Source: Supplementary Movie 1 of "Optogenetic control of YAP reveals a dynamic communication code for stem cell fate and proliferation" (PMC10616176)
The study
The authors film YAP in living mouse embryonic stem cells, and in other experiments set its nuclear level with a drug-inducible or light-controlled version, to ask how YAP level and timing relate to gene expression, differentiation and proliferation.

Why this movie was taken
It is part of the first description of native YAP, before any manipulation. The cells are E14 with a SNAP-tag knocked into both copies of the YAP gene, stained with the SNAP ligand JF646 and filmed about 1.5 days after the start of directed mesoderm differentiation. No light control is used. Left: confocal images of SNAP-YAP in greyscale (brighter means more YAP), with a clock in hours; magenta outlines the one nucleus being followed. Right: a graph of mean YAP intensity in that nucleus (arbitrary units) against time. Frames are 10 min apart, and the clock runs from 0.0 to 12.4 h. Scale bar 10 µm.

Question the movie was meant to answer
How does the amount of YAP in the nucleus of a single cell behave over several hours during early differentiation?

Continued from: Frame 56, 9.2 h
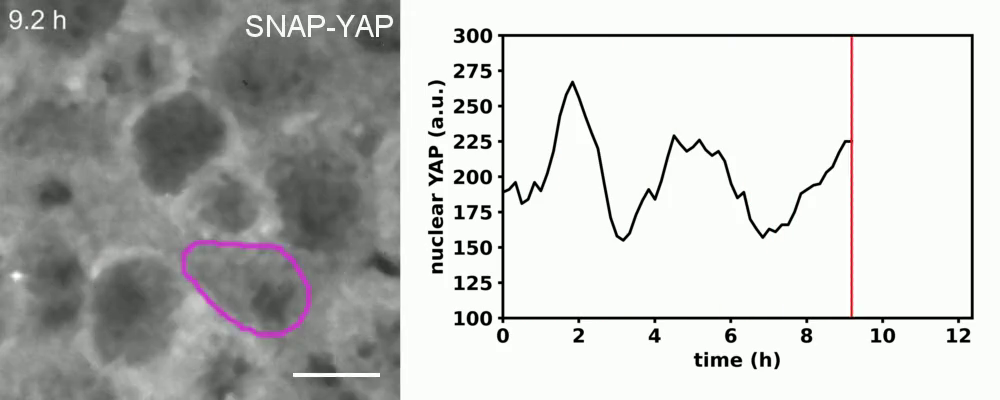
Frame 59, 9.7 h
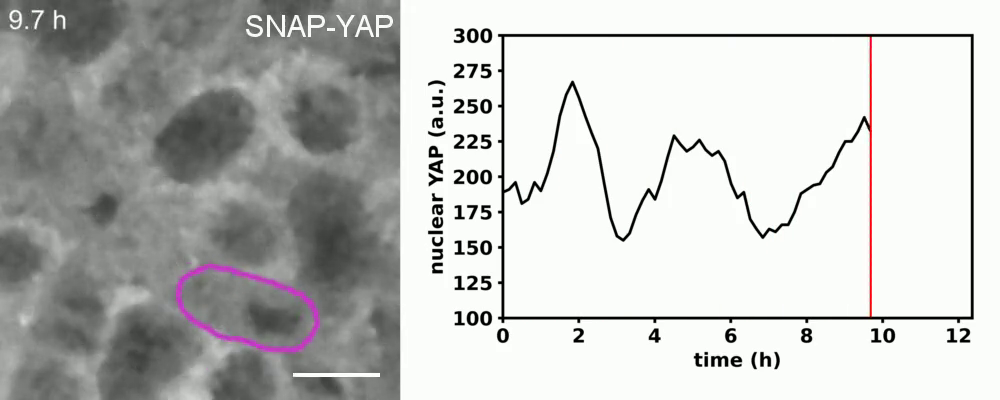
The followed nucleus extends its third YAP rise beyond the second maximum, so the flat step at 9.2 h was a pause. The trace climbs from about 225 to 242 by 9.5 h, then slips to 232. Since the trough YAP has gained more than 50% over about 2.7 h, twice as long as the second rise took. A 4% dip is too small to call export. The colony's cytoplasm has slowly dimmed since the start, through label loss, depth or real change, so this maximum is relatively larger than it looks. The nucleus now reaches about four-fifths of its cytoplasm's brightness, against about 70% at both earlier maxima, so the rises are not steadily damped.

The nucleoplasm is now nearly indistinguishable from cytoplasm, while several neighbours remain clearly YAP-poor, again fitting cell-specific import or retention. The weak boundary also makes the outline less certain. The dark patch sharpens and lengthens to about 6 µm, large for one nucleolus; it may be merged nucleoli, but included cytoplasm could inflate the reading.

The nucleus changes from teardrop to a long, tilted oval between 9.4 and 9.5 h, but YAP climbs about as much in the step before as in this one, so reshaping does not drive the gain. The small nucleus beside it sharpens and then blurs, probably crossing the section.

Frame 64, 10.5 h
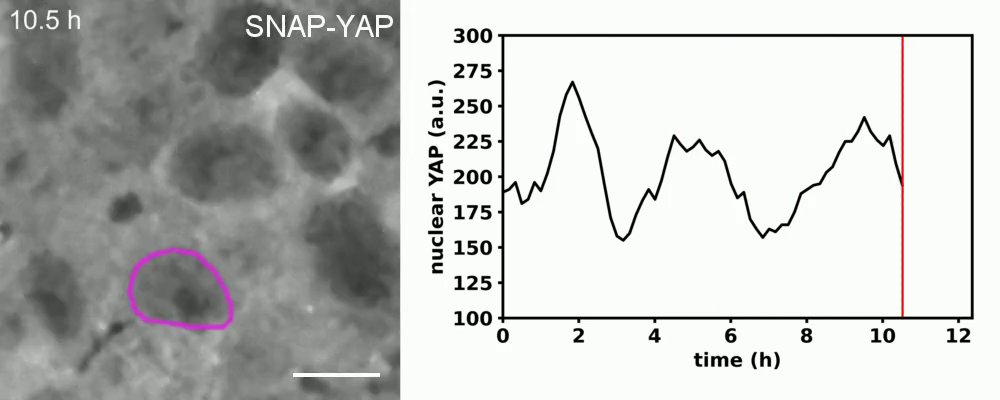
The followed nucleus passes its third maximum and begins losing YAP quickly. The trace eases from about 232 to 222 by 10.0 h and ticks up to 229, then falls to 208 and 194 by 10.5 h. That is a 15% loss in 20 minutes and 20% below the 242 peak, back near its early level. Relative to cytoplasm the level is as high at 10.2 h as at 9.5 h, so this was a raised phase of about 40 minutes before the fall. By 10.5 h the nucleoplasm is again darker than its cytoplasm, so net export or weaker retention probably resumes after a slow build-up.

The outlined area of the nucleus halves between 9.9 and 10.4 h, from a long oval to a small dome, then widens again by 10.5 h. A nucleus is unlikely to shrink and refill so fast, so the section probably grazes its upper or lower cap, where cytoplasm above or below can raise the reading. Its large dark patch reaches the tapered tip, partly outside the outline, and vanishes by 10.2 h, so the merged nucleoli I suggested are doubtful. A smaller patch seen at 10.5 h may deepen the last drop, but the fall had already begun.

The large nucleus below disappears within 10 minutes as a narrow cleft extends nearby, probably through cell movement; this comes too late to trigger the fall.

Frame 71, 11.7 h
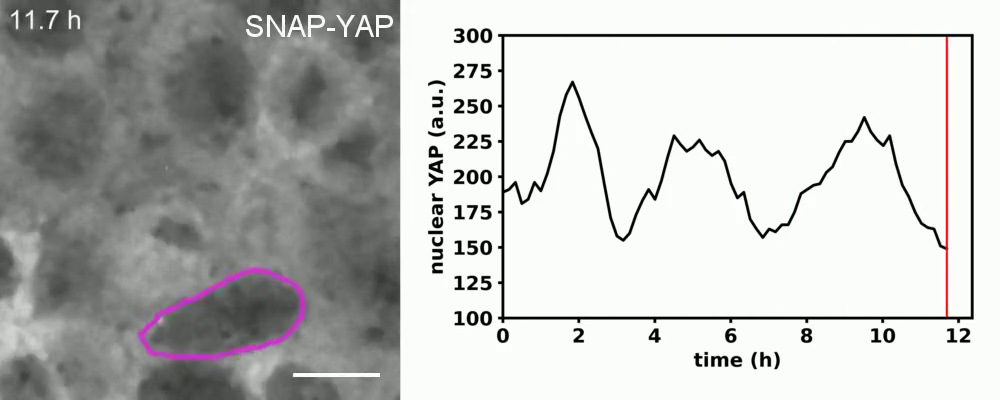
The followed nucleus clears its third YAP rise and sinks to the lowest trace value so far. The trace falls steadily from about 194 to 167 by 11.0 h, slows to 163 by 11.4 h, then drops to 151 and ends near 149 at 11.7 h, about 38% below the 242 peak. The cytoplasm is still brighter than the nucleus, so net export or weaker retention again fits better than a loss confined to total YAP. But cytoplasm is now also about a fifth to a quarter dimmer than at the start. Relative to it, the nucleus stands at about 57%, slightly above the 47-50% of the two earlier troughs, so the lower value does not mean stronger export this time.

The nucleus rounds, then bends and lengthens from about 13 to nearly 20 µm, indented where YAP-rich cytoplasm presses in, probably squeezed by a neighbour. YAP was already falling, so bending did not start the loss. At 11.4 h a YAP-poor end, or an overlapping nucleus, lies outside the outline; its later inclusion may exaggerate the last drop.

A large nucleus above fades out, probably leaving the section, while another emerges below. Low points about 3.6 and then 4.9 h apart reinforce irregular timing.

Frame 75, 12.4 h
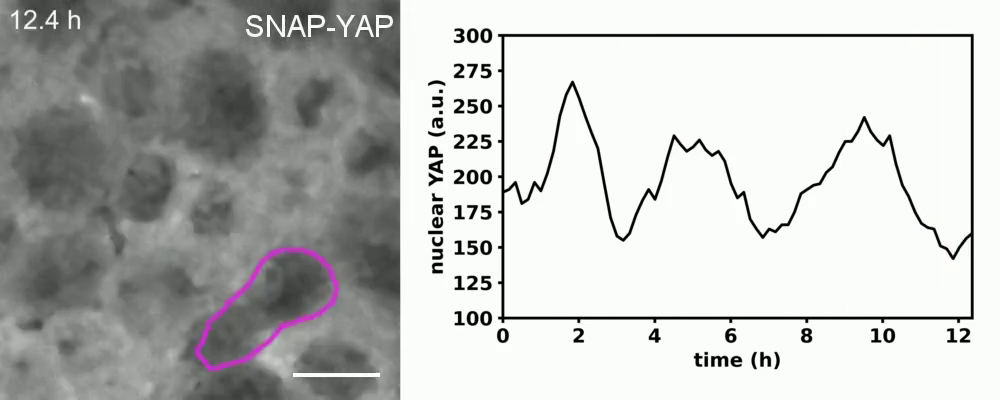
The followed nucleus stops losing YAP and begins a modest recovery. The trace reaches its lowest point, about 142, at 11.9 h, then climbs to 150, 156 and 160 by 12.4 h, a 13% gain in 30 minutes. Import or retention has probably strengthened, but this is not yet a fourth pulse. This trough undercuts the others by about 9%, but the cytoplasm has dimmed by more than that, so the nucleus is no more depleted relative to its cytoplasm (about 55%, against 47-50% before).

The nucleus narrows at its waist between 12.2 and 12.4 h as YAP-rich cytoplasm indents it, after recovery had begun. Its broad end stays darker than the narrow one, so two overlapping nuclei remain possible. Several small YAP-poor nuclei sharpen nearby, so a section shift may contribute.

Over 12 hours, this nucleus shows three rises of about 40-55% (maxima 2.7 and then 5.0 h apart), neither holding steady nor switching permanently. Most neighbours did not follow these rises, which favours cell-specific control, though one upper neighbour fell nearly in step near 6.5 h. One nucleus cannot establish a period, cause or gene response.

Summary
YAP shuttles between cytoplasm and nucleus, so its nuclear level reflects import, export, retention and total supply. In other work, Hippo kinases, contact and tension shift that balance. Here most cells keep YAP mainly cytoplasmic throughout, while the followed nucleus repeatedly gains and loses it. From about 190 it climbs to 267 at 1.8 h, then drops to 155 at 3.2 h. A second rise reaches 229 at 4.5 h and stays near that level until about 5.8 h before falling to 157 at 6.8 h. The third builds slowly to 242 at 9.5 h and falls to 142 at 11.9 h, and a small recovery to 160 ends the movie. The cytoplasm instead dims slowly, by about a fifth to a quarter over the movie, without matching rises. Measured against it, the three cycles remain: the nucleus reaches about 70%, 70% and 80% of cytoplasmic brightness at the maxima and about 47%, 50% and 55% at the troughs. Changing localisation is therefore more likely than synthesis, degradation or bleaching to explain the pulses. The slow dimming could be label loss, imaging depth or less YAP. The nucleus also moves and deforms and nuclei cross the optical section, making exact amplitudes uncertain.

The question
Nuclear YAP in this cell fluctuates in repeated, reversible pulses over hours, neither holding steady nor switching permanently. Three rises of roughly 40-55% peak at 1.8, 4.5 and 9.5 h and fall back to 142-157. Their uneven spacing, height and duration suggest irregular pulsing, but three cycles cannot exclude a noisy oscillator. Spontaneous changes in YAP localisation, with shifts over 30-60 minutes, have also been filmed in human breast epithelial cells and at similar time scales in human embryonic stem cells (PMC7486942). The movie answers clearly for the overall pattern in this nucleus and only partly for the population. The trace at 12.4 h shows it best; the brighter nucleoplasm at 1.8 and 9.5 h, and darker nucleoplasm at 3.2, 6.8 and 11.9 h, support it. Section shifts, especially near 10.4 h, and a possible second nucleus inside the late outline limit precision. Cause and consequence are not shown.

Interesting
1. Pulse shapes differ: the first rise takes about 50 minutes, the second holds a plateau, and the third builds over 2.7 h, yet the nucleus returns each time to roughly half its cytoplasm's brightness. Regulated import or retention above a basal balance could explain this. Moderate confidence for the shapes, low for a true floor, since the relative troughs drift upward. Test with volumetric imaging of many nuclei, a constitutive nuclear marker and photobleaching recovery at different phases.

2. Most neighbours stay YAP-poor during the followed cell's rises, and cell-free gaps open and close without consistent YAP changes. One upper neighbour, however, loses nucleoplasmic brightness between 6.3 and 6.8 h, nearly in step with the followed nucleus. Pulses may thus be cell-specific but occasionally shared between neighbours. Moderate confidence that they are not colony-wide, low for excluding contact or for a true shared fall. Test by tracking neighbours in 3D with membrane and tension reporters, then ablating junctions.

3. The nucleus bends and lengthens to nearly 20 µm by 11.7 h while YAP falls, so deformation need not raise nuclear YAP. In other cells, stretching moves importin 7, which drives YAP import, into the nucleus (PMC8897400). Low confidence, since two nuclei may overlap. Test with a nuclear-envelope marker in 3D and controlled compression.

